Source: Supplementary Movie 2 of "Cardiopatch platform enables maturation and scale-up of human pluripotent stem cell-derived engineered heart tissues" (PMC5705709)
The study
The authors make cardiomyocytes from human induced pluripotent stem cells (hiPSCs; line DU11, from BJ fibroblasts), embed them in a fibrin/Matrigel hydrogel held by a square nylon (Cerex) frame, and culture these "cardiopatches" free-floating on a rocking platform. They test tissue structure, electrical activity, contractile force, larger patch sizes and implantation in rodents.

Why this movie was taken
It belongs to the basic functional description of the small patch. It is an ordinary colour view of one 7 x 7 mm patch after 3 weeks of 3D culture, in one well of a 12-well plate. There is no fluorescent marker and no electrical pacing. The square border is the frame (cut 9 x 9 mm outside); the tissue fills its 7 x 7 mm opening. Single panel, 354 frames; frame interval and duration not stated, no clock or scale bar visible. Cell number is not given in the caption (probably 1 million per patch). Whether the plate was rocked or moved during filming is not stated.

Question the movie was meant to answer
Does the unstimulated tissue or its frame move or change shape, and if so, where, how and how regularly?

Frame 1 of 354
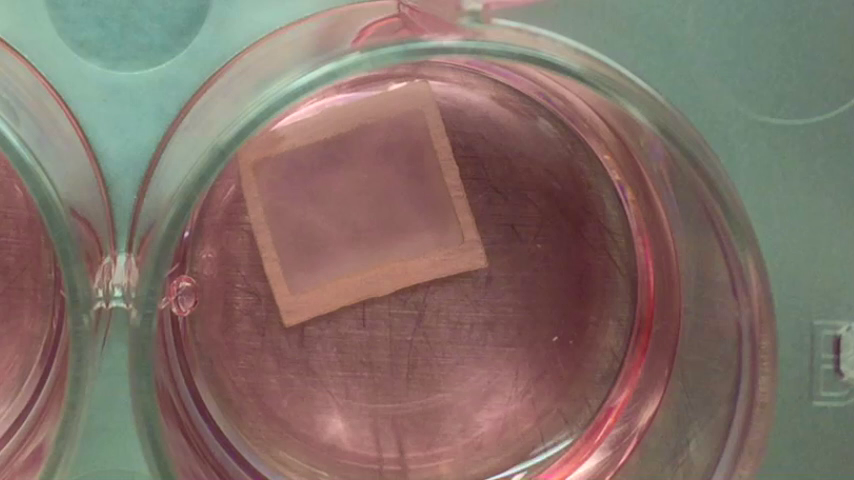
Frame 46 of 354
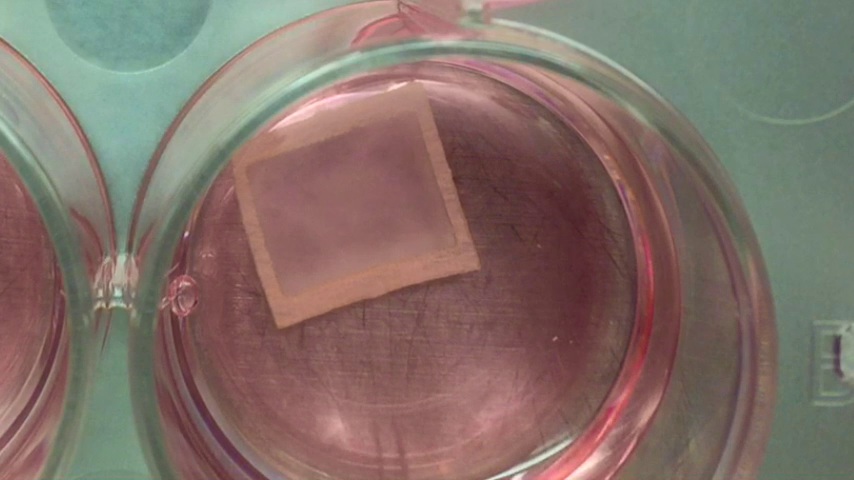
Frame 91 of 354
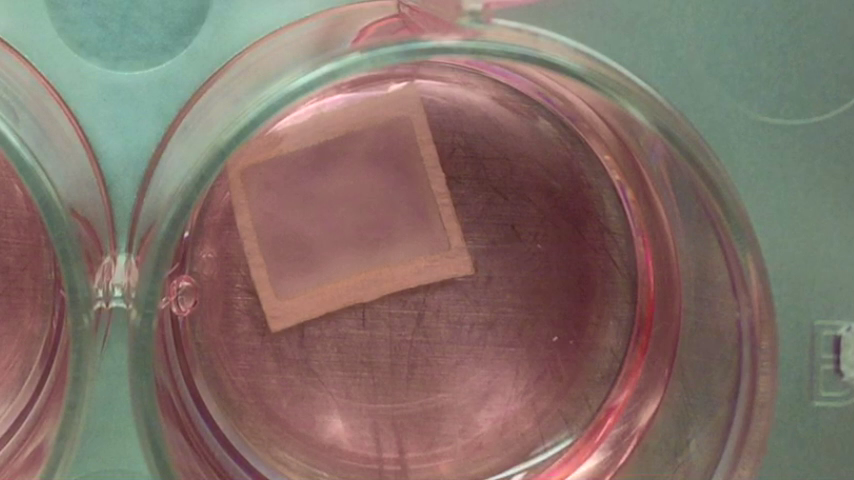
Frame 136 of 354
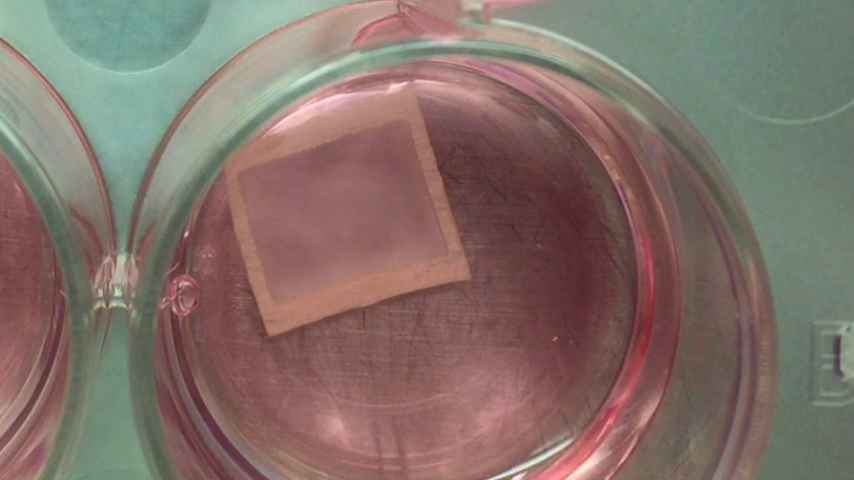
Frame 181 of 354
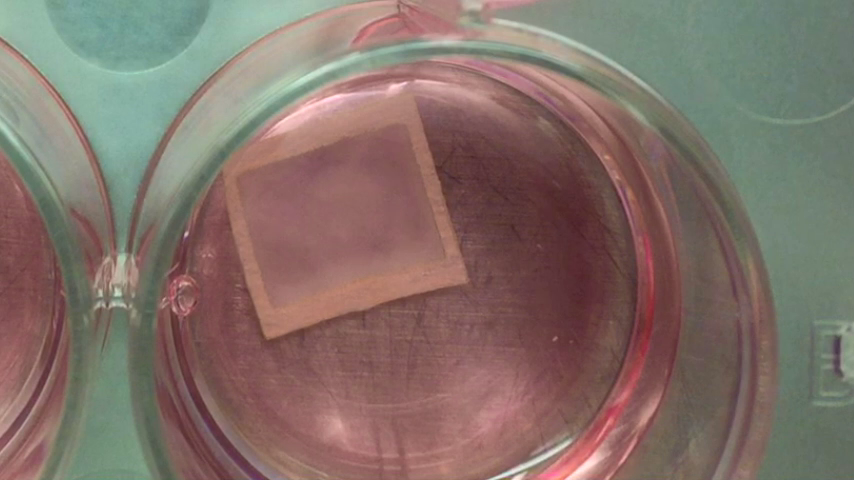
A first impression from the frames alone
The unpaced patch transports itself: each of nine beats leaves a lasting step. Seen in frames: the plate is still while the patch ends about 1.7 mm from its start (scaled to the 7 mm opening) and turns by two to three degrees. Travel occurs around contractions. Long rests show almost none, for example 21-41, 142-162 and 192-212. Established: at low Reynolds number a reciprocal stroke gives no net travel, so a lasting step needs asymmetry, inertia or contact. Inference: the contraction has fast shortening and slower relaxation, and drag or contact is unequal between wall and open sides, so beating becomes directed motion. The background describes functional muscle but no locomotion.

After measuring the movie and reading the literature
Heart patch slides one step per heartbeat
One unpaced sheet of human heart muscle in a nylon frame slid about 1.7 mm across its dish in nine steps, one with each of nine beats, moving mainly while contracted; whether the beat pushes it or only frees it to slide could not be tested.

What is untested comes first. No movie here shows a tissue-free frame, an arrested patch, a levelled plate or a side view, so the cause of the motion is inferred. Everything below rests on one patch and nine beats.

A three-week-old human cardiomyocyte patch in a square nylon frame, not paced, beats nine times. The first reader saw that it also changes place, and that is correct. Registering the frame border and subtracting plate landmarks gives a net path of 37.9 px, about 1.7 mm. The path is a staircase: 9 of 9 contractions leave a step, 2.8-6.9 px long, and 93.5% of travel lies in the 46% of frames around beats. One beat came late, after 51 frames, and so did its step. Codec key-frames recur every 30 frames and do not match. Edge profiles on the right border gave the same steps; the bottom border was less clean.

The reader proposed fast shortening, slow relaxation and unequal drag or contact. The timing asymmetry is real. But within each of nine beats speed follows how contracted the patch is (R2 0.86-0.98), with a lag of 3-4 frames in the first two. Pooled over beats 3-9, contraction rate at the same moment explains almost nothing. Forward path is 38.7 px, backward 0.68 px. The five border points that could be followed advance in both phases, so none acts as a fixed anchor. A small creep persists between beats in the same direction, 8 of 8 rests. Heading settles to 123-128 deg, within the 122-134 deg of the wall rim beside it.

I favour beat-gated sliding at about 0.5: contraction loosens contact and a weak steady push moves the patch until relaxation pins it. Results against it matter. A nearly undamped inertial force fits as well (R2 0.86-0.87), and lagged contraction rate explains up to 0.73 within a beat. I therefore lowered the gating odds and raised those of inertial thrust. Crawling against the wall also remains open. Tilting the plate the other way would decide: gated sliding under gravity should reverse.

Other movies cannot test it: one is hand-held, and in the other the patch looks constrained and its tissue returns to baseline. The passages, Figs. 1, 2 and 5, peer review passages and movie list that I read report beating, not travel. Heart-cell crawlers with engineered friction are known. What is left is an undesigned, symmetric patch that steps with its beat: a modest new case, and a caution that free patches can wander.

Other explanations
1. Self-propelled crawling by unequal friction or wall contact (reader's idea, contact form), ~0.28. For: 9 of 9 beats step one way; contraction 5-7 frames, relaxation 10-12 (the last beat 17, cut by the end of the movie); path parallel to the wall. Against: no tracked border point anchors or slips back, though two corners/edges could not be tracked, and a curled edge pushing on the wall could still act. 2. Inertial thrust or swimming, ~0.17. For: a force that pushes in contraction and brakes in relaxation fits as well as gating if damping is below about 0.02 per frame (R2 0.86-0.87). Against: fit falls to 0.66 at damping 0.1 and 0.39 at 0.2 per frame, and strong damping is expected near the floor (inference); step varies at near-constant contraction. 3. Vibration, rocking or flow independent of beats, ~0.03. Against: landmarks still; the 51-frame interval delayed the step too. 4. Tracking, codec or camera artefact, ~0.02. Against: landmarks and second tracker.

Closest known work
Nearest: PMC12021124 (opened, keyword passages), a crawler review describing Sun et al.'s cardiomyocyte-driven caterpillar robot. Same: rhythmic heart-cell contraction gives net steps on a surface. Differs: designed asymmetric claws; here a plain square frame. PMC9417571 (opened by keyword), skeletal-muscle biobots: generally designed asymmetric for net locomotion; bending changes foot contact and friction. PMC8117231 (opened by keyword): review of cell-powered walkers; it cites, by title only, a hydrogel microcrawler exploiting friction hysteresis (not opened). PMC6895104 (opened, search words not found). Left as new: an undesigned, nominally symmetric culture patch stepping with 9 of 9 beats, at a speed that follows contraction depth. The search was limited, so absence is weak evidence.

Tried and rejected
Colour segmentation leaked (mask grew from 7,636 to 13,251 px) and was discarded; taken literally its beat/rest values were erratic. Local trackers at the top-right corner and top edge followed glare or jumped and were dropped. Bottom-edge local tracker was noisy; line profiles replaced it. Pairwise border lengths did not all recover by the end of the averaged beat, probably because trackers drift. The ~1% drift in apparent area was not interpreted: perspective, refraction or tilt may cause it. A damped inertial model was fitted to separate the rivals; it rejects strong damping but not weak damping. Searches for biohybrid swimmers and walkers mostly returned nothing close.

